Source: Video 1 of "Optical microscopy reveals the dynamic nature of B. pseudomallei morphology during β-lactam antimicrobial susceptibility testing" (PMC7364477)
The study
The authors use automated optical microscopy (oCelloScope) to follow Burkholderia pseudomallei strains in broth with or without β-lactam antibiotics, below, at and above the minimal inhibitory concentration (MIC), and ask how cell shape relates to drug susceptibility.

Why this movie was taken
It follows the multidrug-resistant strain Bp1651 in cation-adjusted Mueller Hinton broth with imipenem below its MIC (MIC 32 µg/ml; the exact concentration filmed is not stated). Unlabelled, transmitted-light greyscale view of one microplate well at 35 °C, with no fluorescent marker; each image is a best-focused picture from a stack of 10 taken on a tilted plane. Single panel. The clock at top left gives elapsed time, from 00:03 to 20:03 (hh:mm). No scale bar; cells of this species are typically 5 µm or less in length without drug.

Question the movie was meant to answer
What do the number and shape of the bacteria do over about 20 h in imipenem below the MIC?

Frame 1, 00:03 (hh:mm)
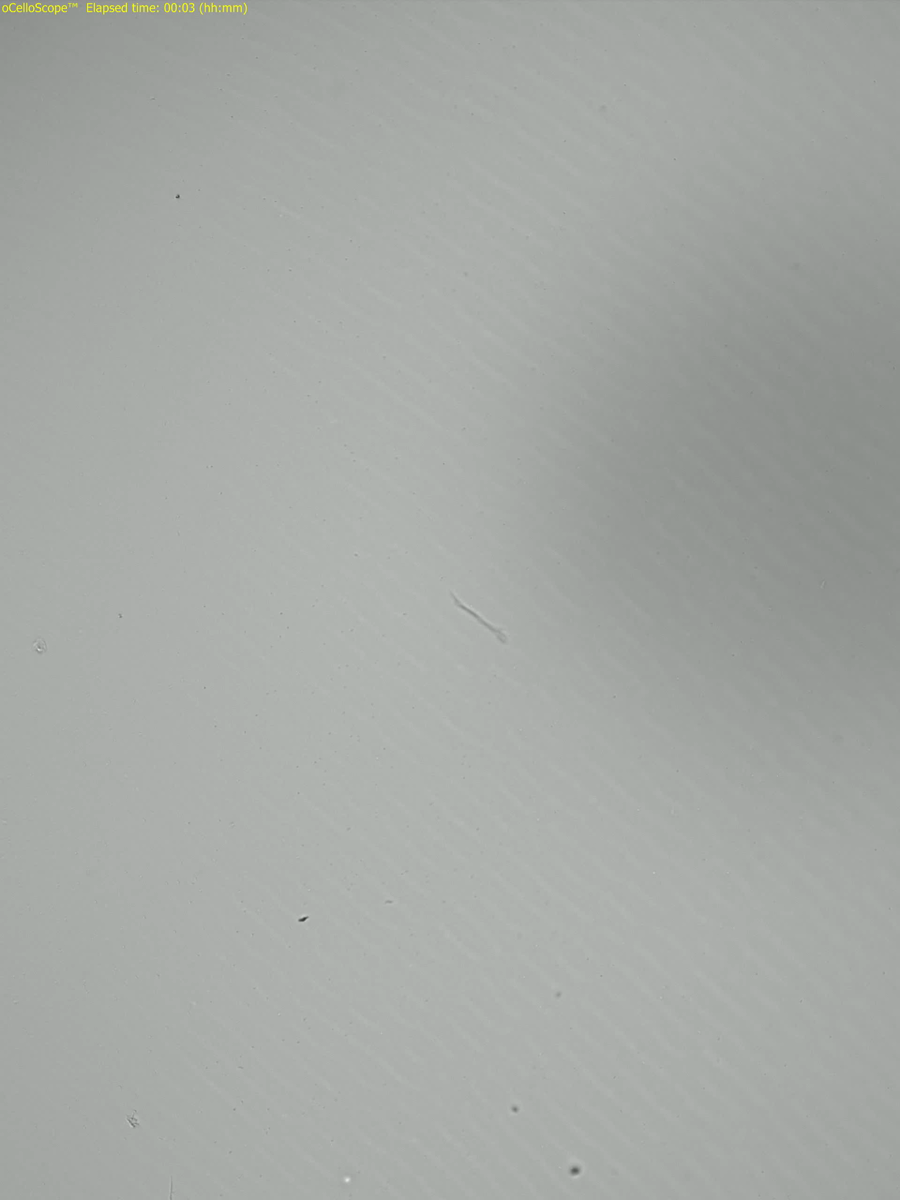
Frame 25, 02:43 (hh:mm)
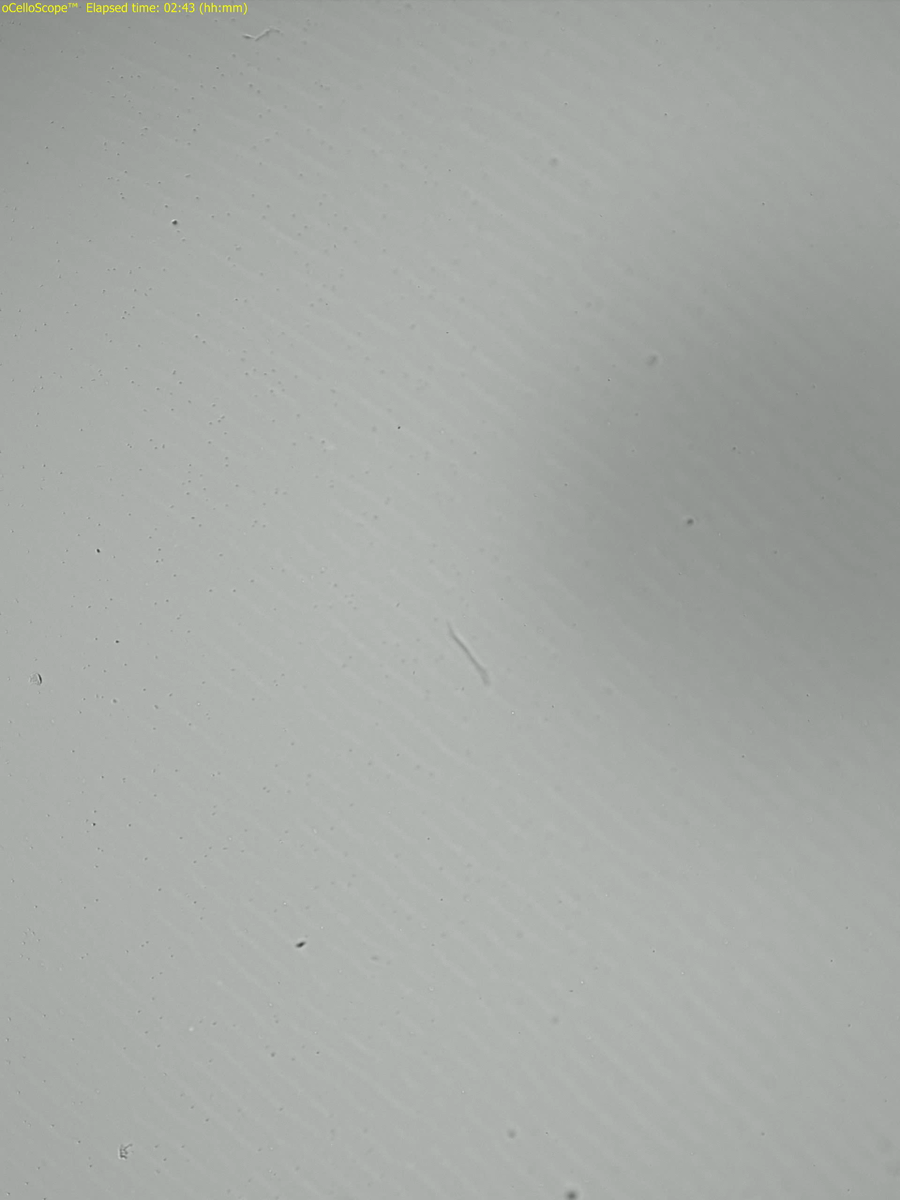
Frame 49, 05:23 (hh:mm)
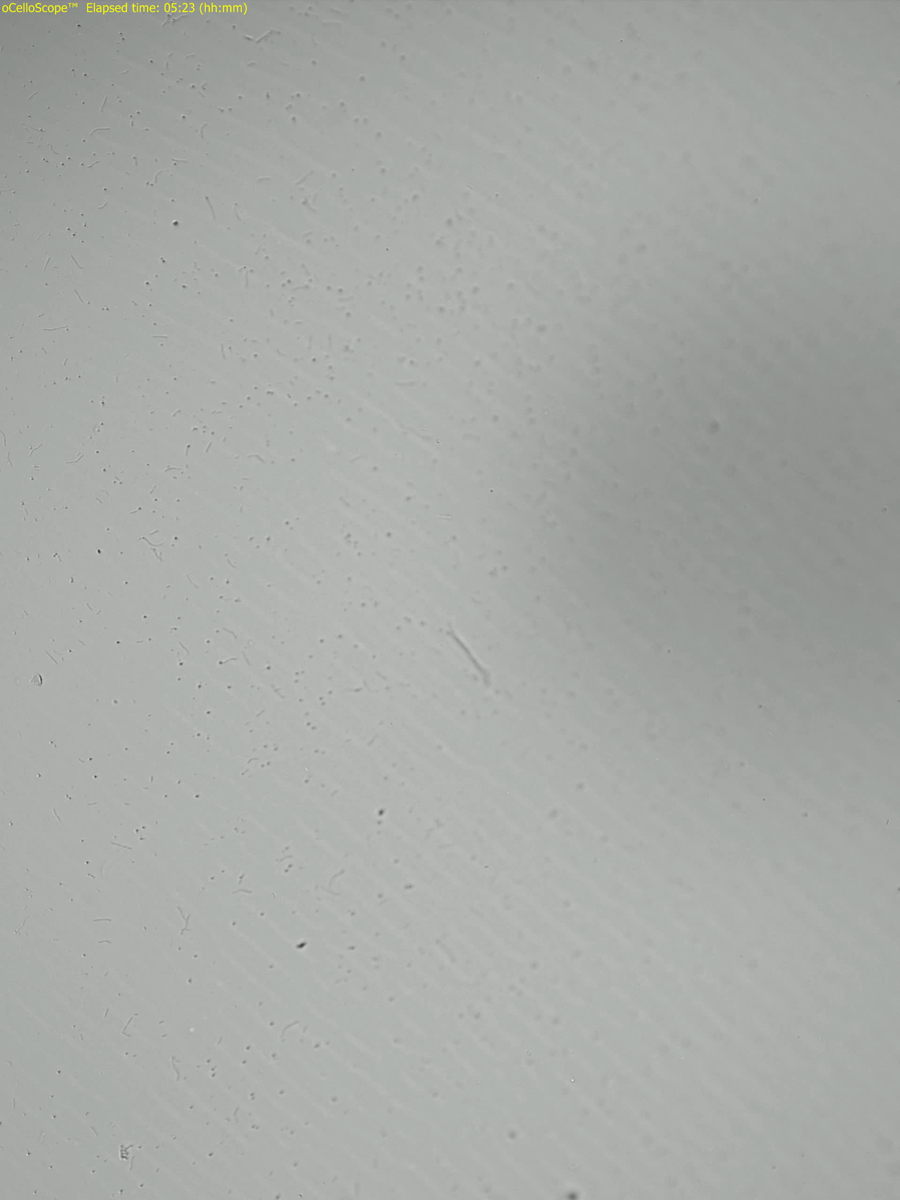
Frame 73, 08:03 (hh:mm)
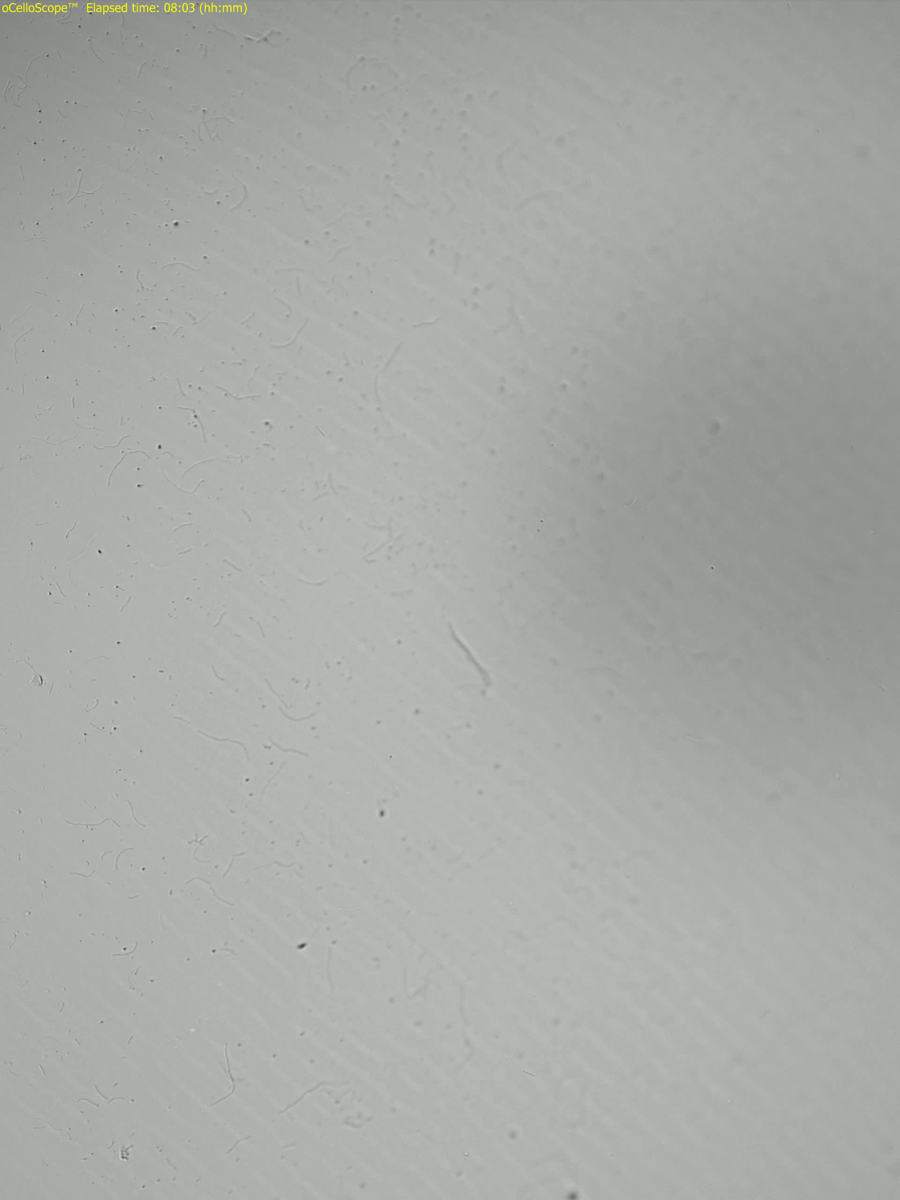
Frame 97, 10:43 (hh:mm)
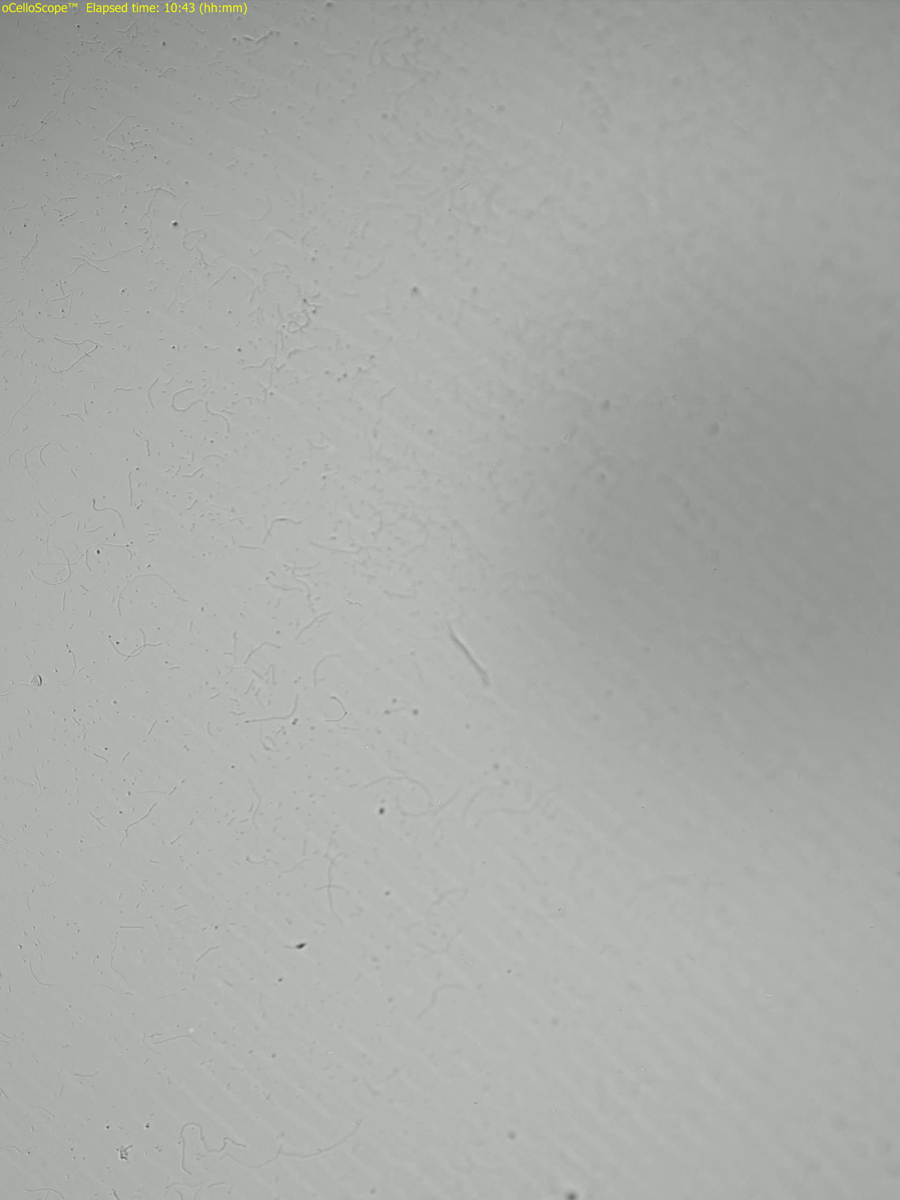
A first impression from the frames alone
Rounded bodies and thin filaments arise side by side in one culture, and the filaments outlast the round bodies. Seen: compact dark bodies enlarge and multiply to about 04:43. Thin rods appear from about 03:30 and become curved threads by 08:03, while the round bodies fall to about half their 05:23 number. Known: in other Gram-negatives PBP2 block tends to round cells and PBP3 block gives filaments, and sub-MIC imipenem in P. aeruginosa binds PBP3 least, so filaments are the less expected form. Inference: cells of one strain differ in which wall machinery fails first (PBP occupancy, PenA content, cell-cycle stage or an SOS block), or the round form is an early stage that later grows out as a thread. Against novelty: drug-induced filaments are well known, and some dots may be rods seen end-on.

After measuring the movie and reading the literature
Dark round cells and threads in one culture
In one filmed well with a low dose of imipenem, dark dot-like bacteria peak at about 5 hours and roughly halve by 8 hours while long threads increase; the paper already reports both round cells and threads for this strain at half the inhibitory dose.

What cannot be tested comes first: no cell could be followed to lysis or regrowth, no movie shows this strain without drug, and unlabelled images cannot show which wall enzyme failed. The claim concerns one well.

The first reader saw two cell forms in one culture, and that is largely in the pixels. Rods rise from about 03:30. Threads number 0-2 from 00:43 to 05:03, then 8 at 05:23 and 32 at 08:03. Dark compact bodies rise from 12 at 02:43 to about 105 at 04:43-05:23 and fall to 42 at 08:03; a second count agrees. Two fixed particles keep their contrast, so general focus loss is not the reason.

Several measurements go against the original wording. All compact objects together fall only to 79%. In a second strip the darkest bodies barely decline, 15 to 13. Bodies darken but their median width hardly changes from about two pixels. Ordinary short cells are also dots at this scale, and my darkness marker separates spheroplasts poorly in the other imipenem movie. Round shape is therefore inferred.

None of five other movies repeats the whole sequence. Imipenem on another strain shows declining dark bodies without threads; ceftazidime gives threads before round bodies; amoxicillin-clavulanate gives threads.

Dots do not visibly turn into threads. Dark bodies lie near threads as often as chance predicts or less in the first three windows (9 of 355, 11 of 359, 22 of 332) and within the chance range later, while the same test finds an excess in the ceftazidime movie. Images 20 minutes apart and moving cells leave this route open.

The best reading is an ordinary mixed beta-lactam response close to the inhibitory dose: some cells round up and many vanish, others elongate. The flat dark area from about 04:00 to 09:00 resembles the paper's 16 ug/ml curve, so half the MIC was probably filmed.

The paper already supplies the ingredients for this strain: a minority of filaments at half MIC, a lag of about 9 h, and spheroplasts with some lysis before recovery. Fig. 1a shows threads with dots below the MIC and dark bodies without threads at it, and Fig. 4b shows a similar mixed time series with another drug and strain. The nearest other papers opened describe filament-spheroplast mixtures in this species and early reversible filaments in resistant E. coli. What remains is a counted order of events in one well, so interest is low.

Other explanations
1. Dots are unresolved short or end-on rods. Likely true of most faint early dots (compact fraction 0.90 in the drug-free movie). Fits the darkest ones less well: isolated round objects with integrated darkness >300 number 3 at 02:43, 17 at 05:23, 7 at 08:03. Against that: the drug-free strain, usable only until it clumps, has 0-1 up to 02:20 but 7 at 03:20, and Video 6 shows the marker is weak. About 12% as the whole explanation.

2. The round form grows out into a thread. Test against it: dark bodies near a thread number 9 of 355 (8.8 by chance), 11 of 359 (17.9), 22 of 332 (23.6), 30 of 229 (22.4, range 13-32), 29 of 221 (25.1), 23 of 193 (25.2). The same test finds an excess in the ceftazidime movie, 487 of 2742 v 320.7. In its favour: a few dot-with-tail pictures, and a small excess over the mean of dots at thread ends late on (8 v 3.5 at 11:43, 15 v 6.1 at 12:03), outside the stated window. Lineage cannot be followed. About 10% as main route.

3. Threads come from ordinary rods that stop dividing. Fits rods rising before threads; part of the best explanation, not proven.

4. Focus or drift artefact. Fixed-particle contrast is stable; out-of-plane drift of bodies is not excluded. About 3%.

5. Cell-to-cell PBP occupancy, PenA, cell-cycle stage or SOS: untestable in unlabelled images.

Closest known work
PMC7364477 (source; opened): nearest. Same strain, drug and movie; reports filaments, spheroplasts, some lysis and recovery at 1/2 MIC, and Fig. 4b shows a similar mixed time series for another strain and drug. Left as new: only the counted order of the two forms in this well.

PMC6299660 (opened, passages): same group and instrument; filaments, then more spheroplasts, then only spheroplasts as amoxicillin-clavulanate rises in strain ATCC 23343; links imipenem to PBP2/PBP1b and spheroplasts. Differs: drug, strain, no counts over time.

PMC4367913 (opened, passages): resistant E. coli filaments first in cefotaxime, then returns to normal size; spheroplasts after 14-17 h at high dose. Differs: species, drug, order.

PMC12880740 and PMC8853513 (not opened, search openings only): carbapenem tolerance through spheroplasts. Not checked for filaments.

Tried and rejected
Single-cell tracking: only 5-20% of dark bodies lie within 3 px in the next image, 03:43-09:23 (null about 1%). Darkness >15 as a spheroplast marker: drug-free rods and clumps pass it (102 at 03:20). Integrated darkness >300: weak in Video 6. A first size fit gave no output; moments replaced it (output truncated), and the missing focus and Video 6 controls were rerun. Threads arising from dark bodies: not supported.

